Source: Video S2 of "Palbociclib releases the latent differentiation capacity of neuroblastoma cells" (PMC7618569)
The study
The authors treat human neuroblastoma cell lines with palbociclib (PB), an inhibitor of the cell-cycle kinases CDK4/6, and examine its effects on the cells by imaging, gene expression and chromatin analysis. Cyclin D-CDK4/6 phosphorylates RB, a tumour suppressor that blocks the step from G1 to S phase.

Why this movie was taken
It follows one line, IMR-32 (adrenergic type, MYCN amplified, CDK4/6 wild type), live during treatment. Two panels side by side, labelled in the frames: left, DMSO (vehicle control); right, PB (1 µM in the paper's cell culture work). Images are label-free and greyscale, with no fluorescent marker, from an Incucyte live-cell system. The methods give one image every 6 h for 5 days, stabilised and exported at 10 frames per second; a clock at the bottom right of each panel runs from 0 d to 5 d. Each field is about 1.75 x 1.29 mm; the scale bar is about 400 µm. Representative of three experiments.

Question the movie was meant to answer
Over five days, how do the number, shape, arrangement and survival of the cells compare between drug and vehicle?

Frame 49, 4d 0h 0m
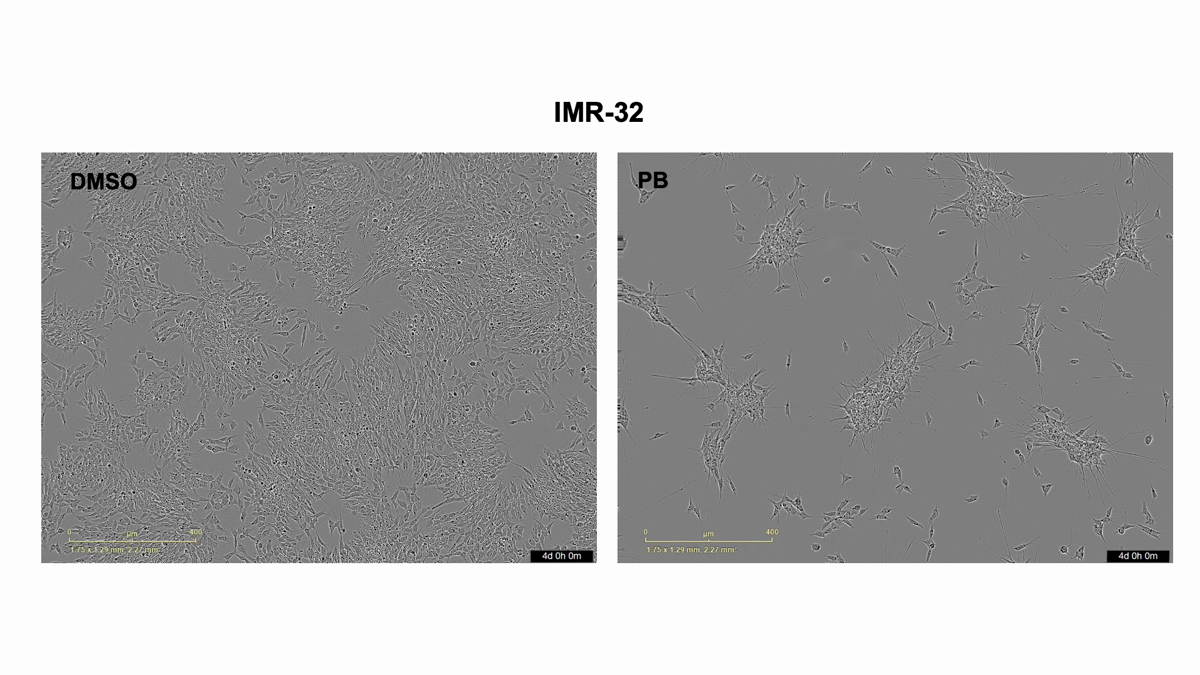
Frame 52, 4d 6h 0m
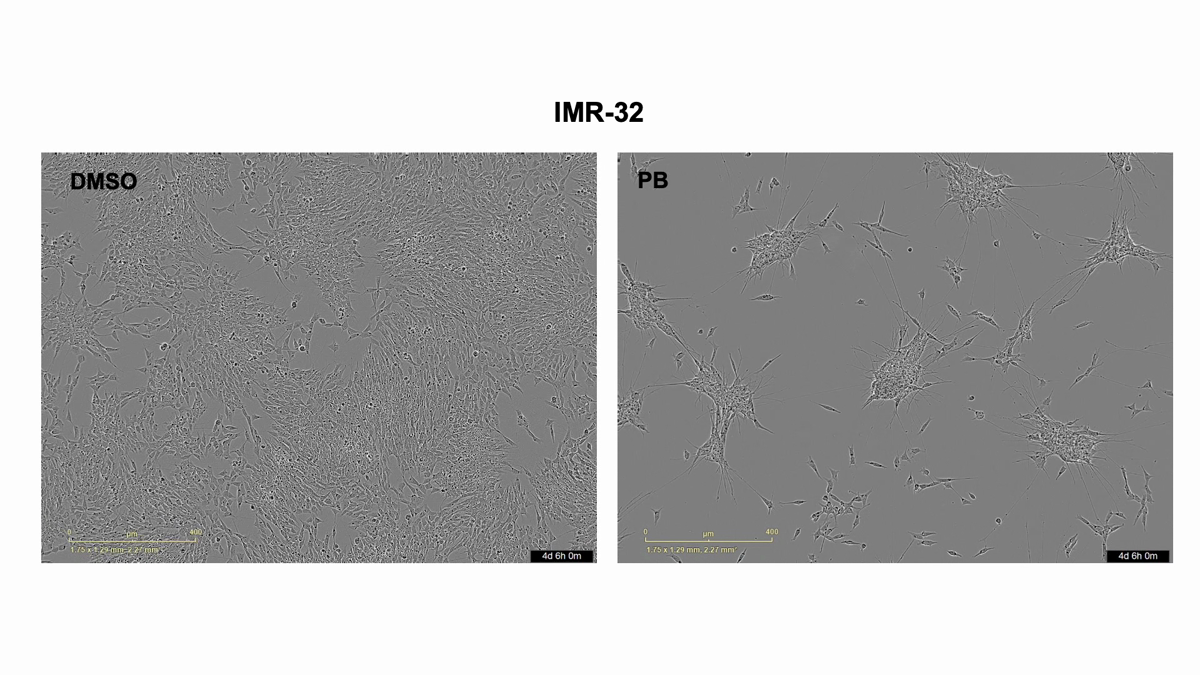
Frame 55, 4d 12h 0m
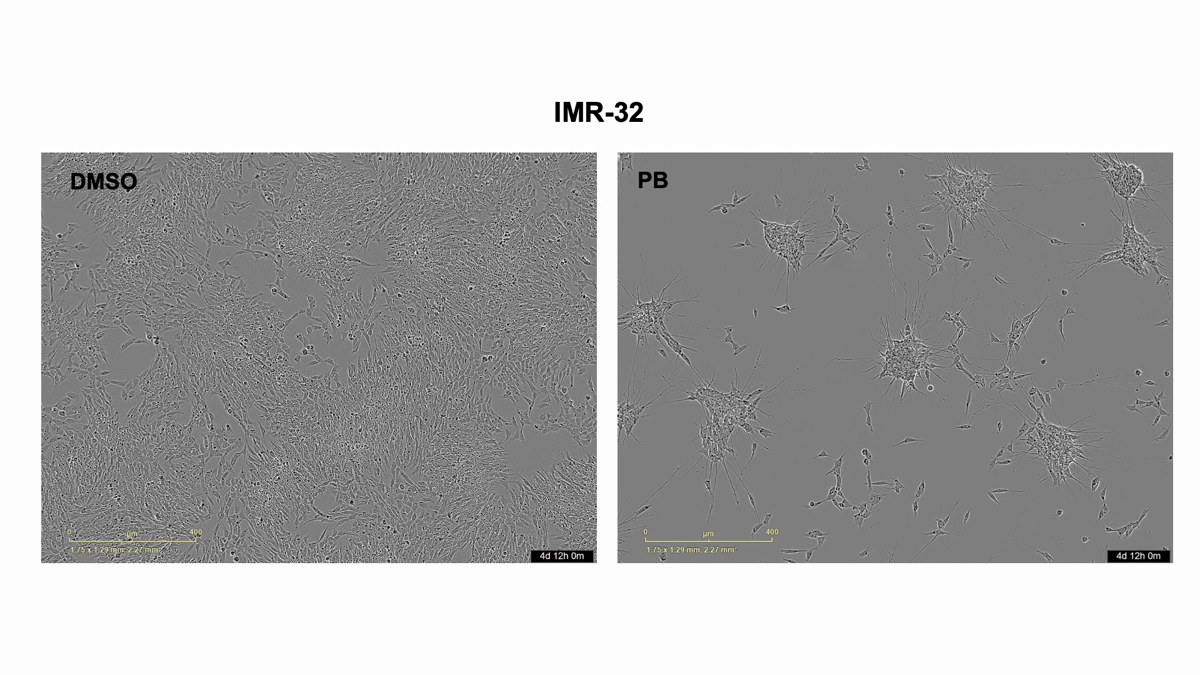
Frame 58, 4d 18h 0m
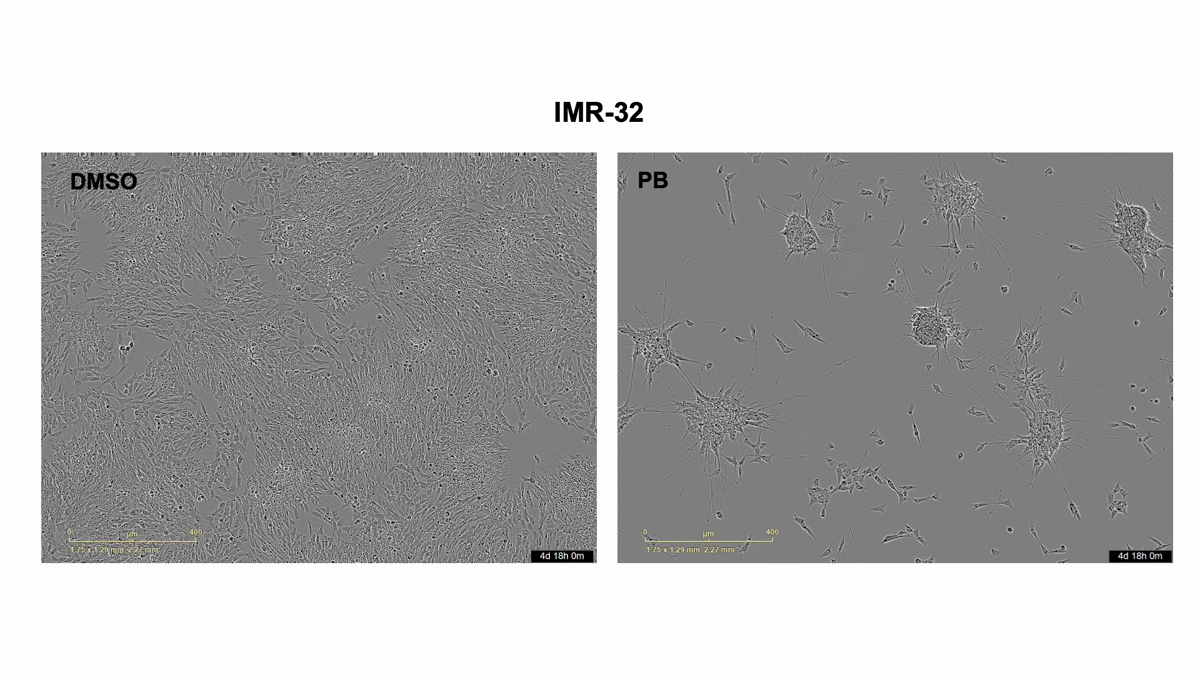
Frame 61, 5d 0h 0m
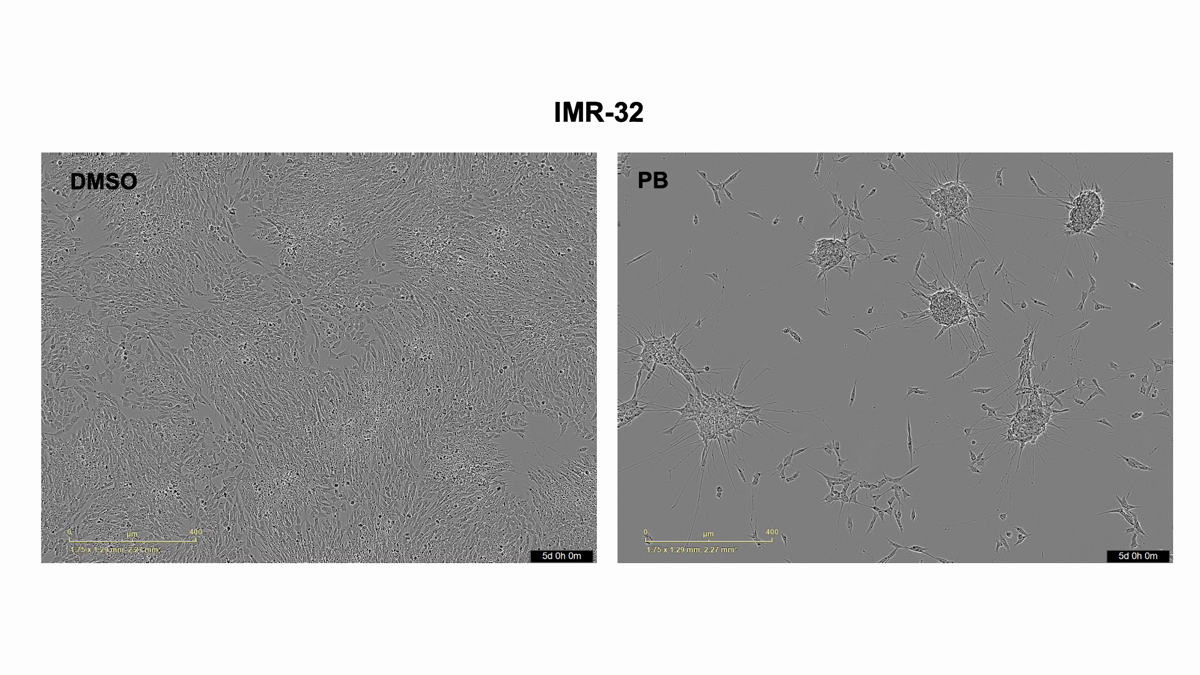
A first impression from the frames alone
Five PB clusters converge on one region while the left-hand group stays put, as if a tethered multicellular network is contracting. Frames: between 4d 12h and 5d, the central cluster moves up and right, the upper-left moves right, the upper-right moves left, the lower-right moves up and left, and the top one shifts slightly. All head roughly towards a point between the top and central clusters. From the overview images, the centres of the central and top clusters go from nearly 600 µm apart to a little over 300 µm. The left-hand group barely moves, so field drift cannot explain this. The notes recorded pairwise approaches, not a shared convergence. Known: contractile cell aggregates can pull on each other through fibres, bridging cells or a deformable substrate. Inference: strands between arrested clusters may carry tension across about 1 mm, resembling the gathering of neurons into ganglion-like nodes. Crawling up a secreted gradient would look similar, and with few clusters chance is possible.

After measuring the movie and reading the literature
Drug-treated tumour-cell clumps draw together, cause untested
In one field of palbociclib-treated neuroblastoma cells, five of nine tracked clumps drew closer together in the last 12 hours, but two other fields of the same line showed no significant convergence, and having a visible strand between two clumps did not make them likelier to approach.

Not tested, and decisive: no strand was cut, contraction was not blocked, and images are 6 h apart. The claim that tension draws the clusters together therefore cannot be settled here. The one comparable movie did not show significant convergence (0 of 6 windows), though its test has little power.

Under palbociclib, IMR-32 cells stop filling the dish and gather into clusters that send out long neurites and round up. In the last 12 hours of this field, five of nine tracked clusters move inward. They travel 61-221 um, and 10 of 10 distances between them shrink; centre and top go from 565 to 325 um. Drift cannot shorten distances. Against random directions, allowing for the choice of the best five of nine, p is 0.0004. Against that, a stricter automated tracking gives p 0.11, a single focus for all nine clusters is not better than chance (p 0.09), the window was picked afterwards, and only three independent images exist.

Two details were misread. The left-hand group is not all still: one cluster moves 111 um and closes on its neighbour. The upper-right cluster is two bodies fusing at the frame edge, and moves inward only in the last 6 h.

Do strands predict approach? Straight strands are clear, and top/upper-right, top/centre and the left-hand clusters do close. But by eye 4 of 6 linked pairs approach, and so do 13 of 15 other pairs. The large left and centre clusters remain joined by a straight strand while parting from 604 to 815 um. Local tension with strands lengthening between groups is possible, not shown.

The best reading, about 60%, is coarsening of motile, adhesive aggregates that fuse and round up. The centre cluster truly translocates, ending beyond the two bodies that formed it. In Video S5, motion towards the nearest cluster is 0.01 (36 steps, PB) and 0.15 (38 steps, PB+RA), against 0.23 (60 steps) here. What drives the motion, and whether the drug is required, is untested; control wells become confluent.

The paper reports clustering and neurite growth and shows spheres joined by straight TUBB3 fibres at 11 days; many cells still enter S phase. In what I read and viewed it does not measure cluster motion. Tension-linked gathering of neuronal clusters was proposed for rat hippocampal cultures (PMC3222678). What is left as new is one field of a tumour line doing something similar.

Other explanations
1. Neurite-borne tension (about 25% as main cause; local help is plausible). For: straight strands join top to upper-right in all three images, and that pair closes 526 > 430 um; dense parallel strands join top to centre at 61, and that pair closes 565 > 325 um; the left-hand clusters are bridged and L1-large closes 376 > 244 um. Against: scoring links by eye among the seven main clusters, 4 of 6 linked pairs approached (top/upper-right, top/centre, centre/lower-right through bridging cells, L1/large left) and 13 of 15 other pairs did, so links did not predict approach. The large left and centre clusters stay joined by a straight strand at 55, 58 and 61 while parting 604 > 734 > 815 um; upper-left and L1, with a strand via a small cell at 61, part 493 > 630 um. The equal-distance comparison is not possible with so few pairs; some links appear only at 61, and tug-of-war between unequal pulls is not excluded.
2. Chance plus choice of window and edge loss (about 10%). For: p 0.11 by automated tracking, no replication, window picked afterwards. Against: selection-corrected p 0.0004.
3. Chemoattraction (about 4%): untested, not separable at 6 h.
4. Drift or stabiliser artefact (about 1%): cannot shorten pair distances.

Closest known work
Nearest, opened by search terms: PMC3222678, rat hippocampal neurons on patterned surfaces; clusters joined by straight, fasciculated neurites migrate together, merge and gather at the centre of the pattern, and the authors propose that tension in the neurites drags clusters together. Same: the behaviour and the proposed mechanism. Different: primary neurons, confined patterns, no tumour line, no CDK4/6 inhibitor. Left as new: the same kind of approach of clusters in one unconfined field of PB-treated IMR-32.
PMC6783273 (opened by search terms): rat cortical networks; clustering by attraction between migrating neurons, in an activity-dependent model; not neuroblastoma.
Abstract or its opening only: PMC3904852 (locust neurons self-organise into clusters), PMC4379946 (neural spheroids joined by bundles), PMC5478281 (axon tension and zippering).
Six searches found no paper tracking aggregate convergence in PB-treated neuroblastoma.

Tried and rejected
First segmentation merged bridging cells; second had a false border strip; both replaced. Background cross-correlation for drift was unusable (peaks at most about 0.09). The burnt-in scale bar and clock stay put and are not evidence on drift. The optical smudge works to frame 58 but fails at 61 (correlation 0.14). My earlier suspicion that picking five of nine explained the result was tested and rejected (p 0.0004). Fusion alone was rejected for the centre cluster, which overshoots. My earlier claim that linked pairs do not support tension rested on too few examples; it is replaced by a count over all 21 pairs, with links judged by eye. No automatic strand tracing.

